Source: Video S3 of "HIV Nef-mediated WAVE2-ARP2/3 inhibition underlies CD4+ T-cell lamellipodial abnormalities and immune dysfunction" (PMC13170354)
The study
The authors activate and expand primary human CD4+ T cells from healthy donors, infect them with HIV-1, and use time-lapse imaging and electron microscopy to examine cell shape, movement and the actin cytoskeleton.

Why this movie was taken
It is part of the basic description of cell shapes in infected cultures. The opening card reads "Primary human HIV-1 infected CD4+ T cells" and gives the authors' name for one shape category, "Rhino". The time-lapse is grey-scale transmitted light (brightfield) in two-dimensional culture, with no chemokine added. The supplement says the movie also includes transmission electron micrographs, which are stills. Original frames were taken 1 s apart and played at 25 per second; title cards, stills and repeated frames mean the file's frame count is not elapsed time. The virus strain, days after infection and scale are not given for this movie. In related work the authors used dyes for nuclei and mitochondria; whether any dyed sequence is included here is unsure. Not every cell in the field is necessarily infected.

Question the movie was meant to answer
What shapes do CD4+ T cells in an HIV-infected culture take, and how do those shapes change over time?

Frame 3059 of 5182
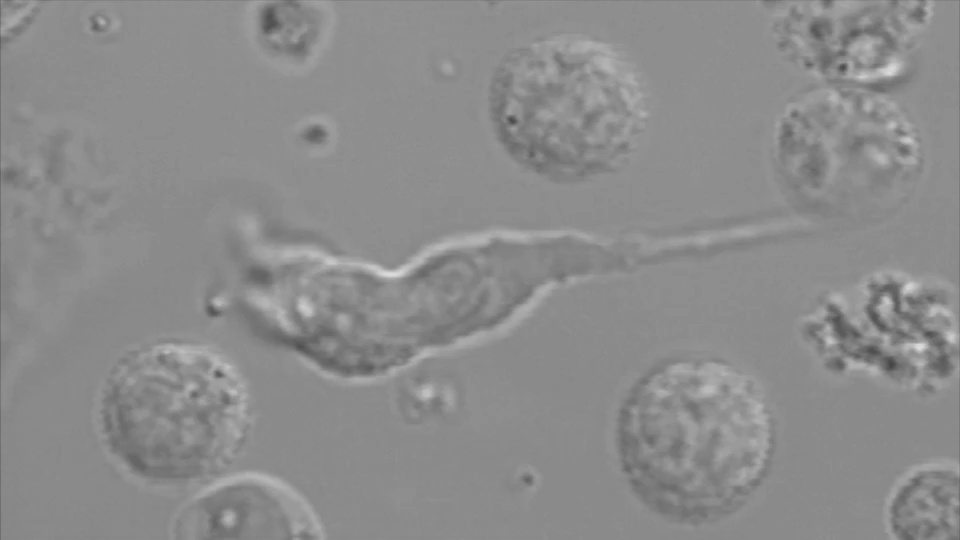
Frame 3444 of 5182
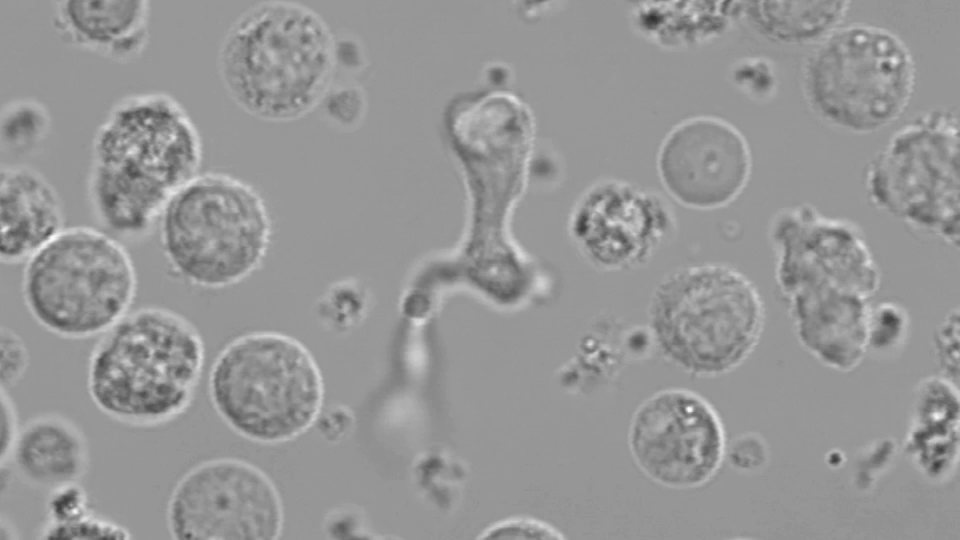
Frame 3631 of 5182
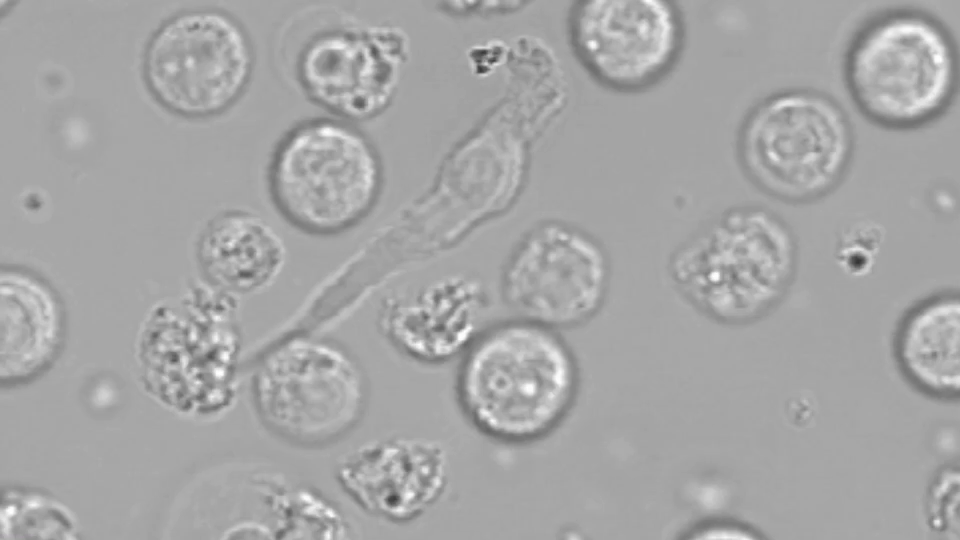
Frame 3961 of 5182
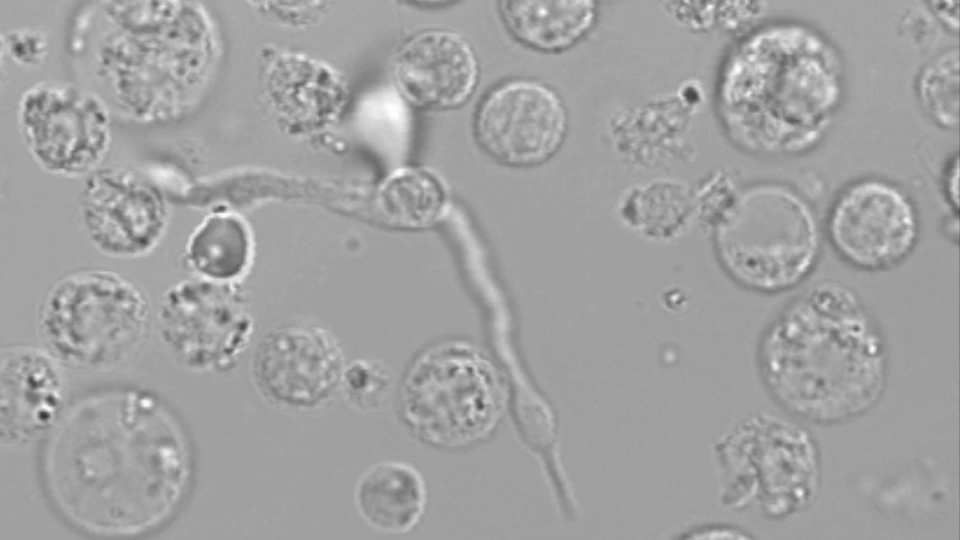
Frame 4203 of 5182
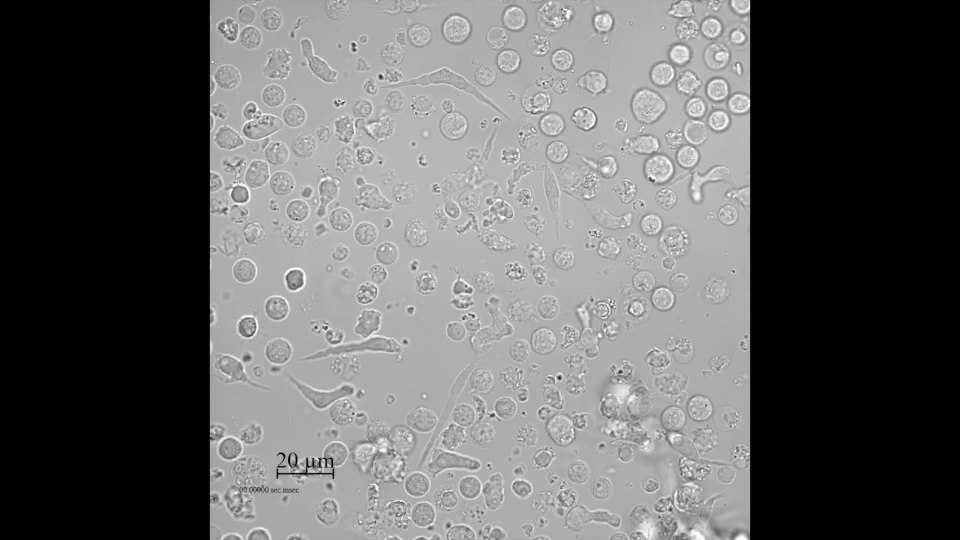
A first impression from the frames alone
A roughly 60 µm structure has two arms and a bulb-ended limb joined at one flexible hub. Seen: the limbs bend, swing through depth and remodel independently for about five minutes without detaching, and the hub compacts from granular to rounded. Similar arm-and-hub shapes occur elsewhere (by frames 4203 and 4753). Inference: these may be horned cells adhering at one pole, a small syncytium that inherited several horns, or one branched cell. Each has different consequences for HIV spread. Established: HIV Env can fuse CD4+ cells, and T cells can adhere through integrins. One two-limbed shape elsewhere was a single folded cell, so not every hub needs several cells.

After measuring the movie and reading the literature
A three-limbed T-cell figure that stays joined
In an HIV-infected culture, two long arms and a bulb stay joined at one flexible hub for over five minutes; this one figure may be several horned T cells joined at their rears, a small fused cell or one branched cell, and similar two-armed figures in uninfected drug-treated cells show that shape alone cannot prove fusion by the virus.

What is missing comes first: nothing in this clip tests membrane continuity, number of nuclei, fusion or adhesion. My search for nuclei along the arms was inconclusive. So the figure is shown; what it is made of is inferred.

Seen: one structure, with two arms of about 34 and 33 um and a bulb of about 11 um, stays joined in 19 of 19 wide-field frames over 5 min 15 s. The bulb swings from one side of the hub to the other and no limb detaches. The close-up is the same footage enlarged, so the count remains one. The other hubs named by the first reader were not confirmed.

Is it several cells? A migrating T cell has a pushing front and a sticky rear, the uropod (established). Arm 1 swells to 4.0-4.5 um and narrows to about 2.5 um at the hub, with granules beside that neck, as a cell attached by its rear would. Its volume is about that of one round cell. But it is only about 0.5-0.8 of the isolated horned cell nearby, and arm 2 is smaller where it could be traced. These numbers weaken the reading and keep one branched cell alive. In Video S2, one close look-alike (2191-2221) has a visible nucleus in each of its two arms, which favours several cells.

Fused or adhering? The authors show that look-alike under the card "Syncytia". In the EGFP-virus Video S6, one similar figure has a bright bulb and arm and a faint second arm; focus prevents a verdict. In Video S5, two jointed two-armed figures occur in uninfected cells given the ARP2/3 inhibitor CK-666 and stay joined for about 2.5 and 4 min. Envelope cannot be needed for those, but they lack a third limb and may be single two-horned cells. No figure of this kind was seen in 48 sampled frames of untreated uninfected cells.

In print: the source shows such shapes in S2, and two horned cells meeting in Fig 1C, but no passage found describes hubs. Video S4, cited in the Fig 1C legend, was not opened. The nearest paper opened, PMC4690882, describes multi-branched small HIV syncytia in lymph node and 3D gels. What is left as new is small: such shapes in 2D, and two jointed figures without virus.

Commitment: several cells 0.7 (separate 0.4, fused 0.3), one branched cell 0.25, chance contact 0.05. The safe conclusion is that outline alone does not identify a syncytium. Membrane and nuclear dyes with a fusion inhibitor would decide.

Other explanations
1. Small syncytium (0.3). For: infected culture; the S2 section carded "Syncytia" includes the look-alike 2191-2221 and multi-horned bodies 2143-2185 and 2689-3061; in S6 (1046-1106, 1 figure) an EGFP-bright bulb and arm join a faint second arm, which one cytoplasm could give. Against: no fusion event is seen in the target clip; in S6 the faint arm is mostly dark, which separate cells could also give, and focus confounds both.
2. One branched cell (0.25, raised after the recheck). For: arm volumes below an isolated horned cell; arm nuclei not resolved; a single folded cell occurs at 4735. Against: arm 1 is about one round cell by volume (0.7-1.45) and has granules near the hub, whereas the paper describes the horn as free of membrane-bound organelles.
3. Chance contact or overlap (0.05). For: crowded field; no density-matched overlap test was done. Against: joined in 19 of 19 frames while the limbs swing.
4. A dying cell or debris as glue at the hub: a form of the adhesion reading, not excluded. Fig 1C shows a granular body where two horned cells meet.
5. Splice artefact: the close-up is a replay, but the wide footage shows the same figure.

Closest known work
PMC4690882 (opened, keyword passages) is the nearest: small HIV-1 T-cell syncytia, 2-5 nuclei, in lymph node and 3D gels, with nuclei switching between clustered and scattered; total branch length of multi-branched syncytia was measured. Same: elongated, changing, multi-branched figures. Differs: labelled nuclei and 3D; it says very elongated forms have not been observed in 2D cultures, whereas this is 2D; no uninfected counterpart in the passages read. Left as new: only the display of such shapes in 2D, and jointed two-armed figures in uninfected CK-666 cells.
PMC2965768 (not opened; abstract opening): infected T cells contact targets preferentially by Gag-bearing uropods. Related to rear contact, not to shared hubs.
PMC5289631 (not opened): review of HIV syncytia.
PMC13170354 (source, opened in part).

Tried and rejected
Whole-structure volume budget: dropped. Arm 2 trace failed in 2 of 3 frames, bulb and hub were not traced, and the isolated-cell control varied from 609,000 to 900,000 px3 between two frames of one cell. What could be measured went partly against whole-cell arms.
Brightness and texture along the arms for nuclei: no clear step; not validated on a known nucleus.
EGFP continuity in S6: faint and intermittent in the second arm, confounded by focus and compression; maps only, no numbers.
Hub count against density-matched overlap: not done; clips are edited.
My first report put one branched cell at 0.15 and several cells at 0.8, and gave the isolated-cell control as 1.4-3.6 by mixing two reference sizes; corrected here.

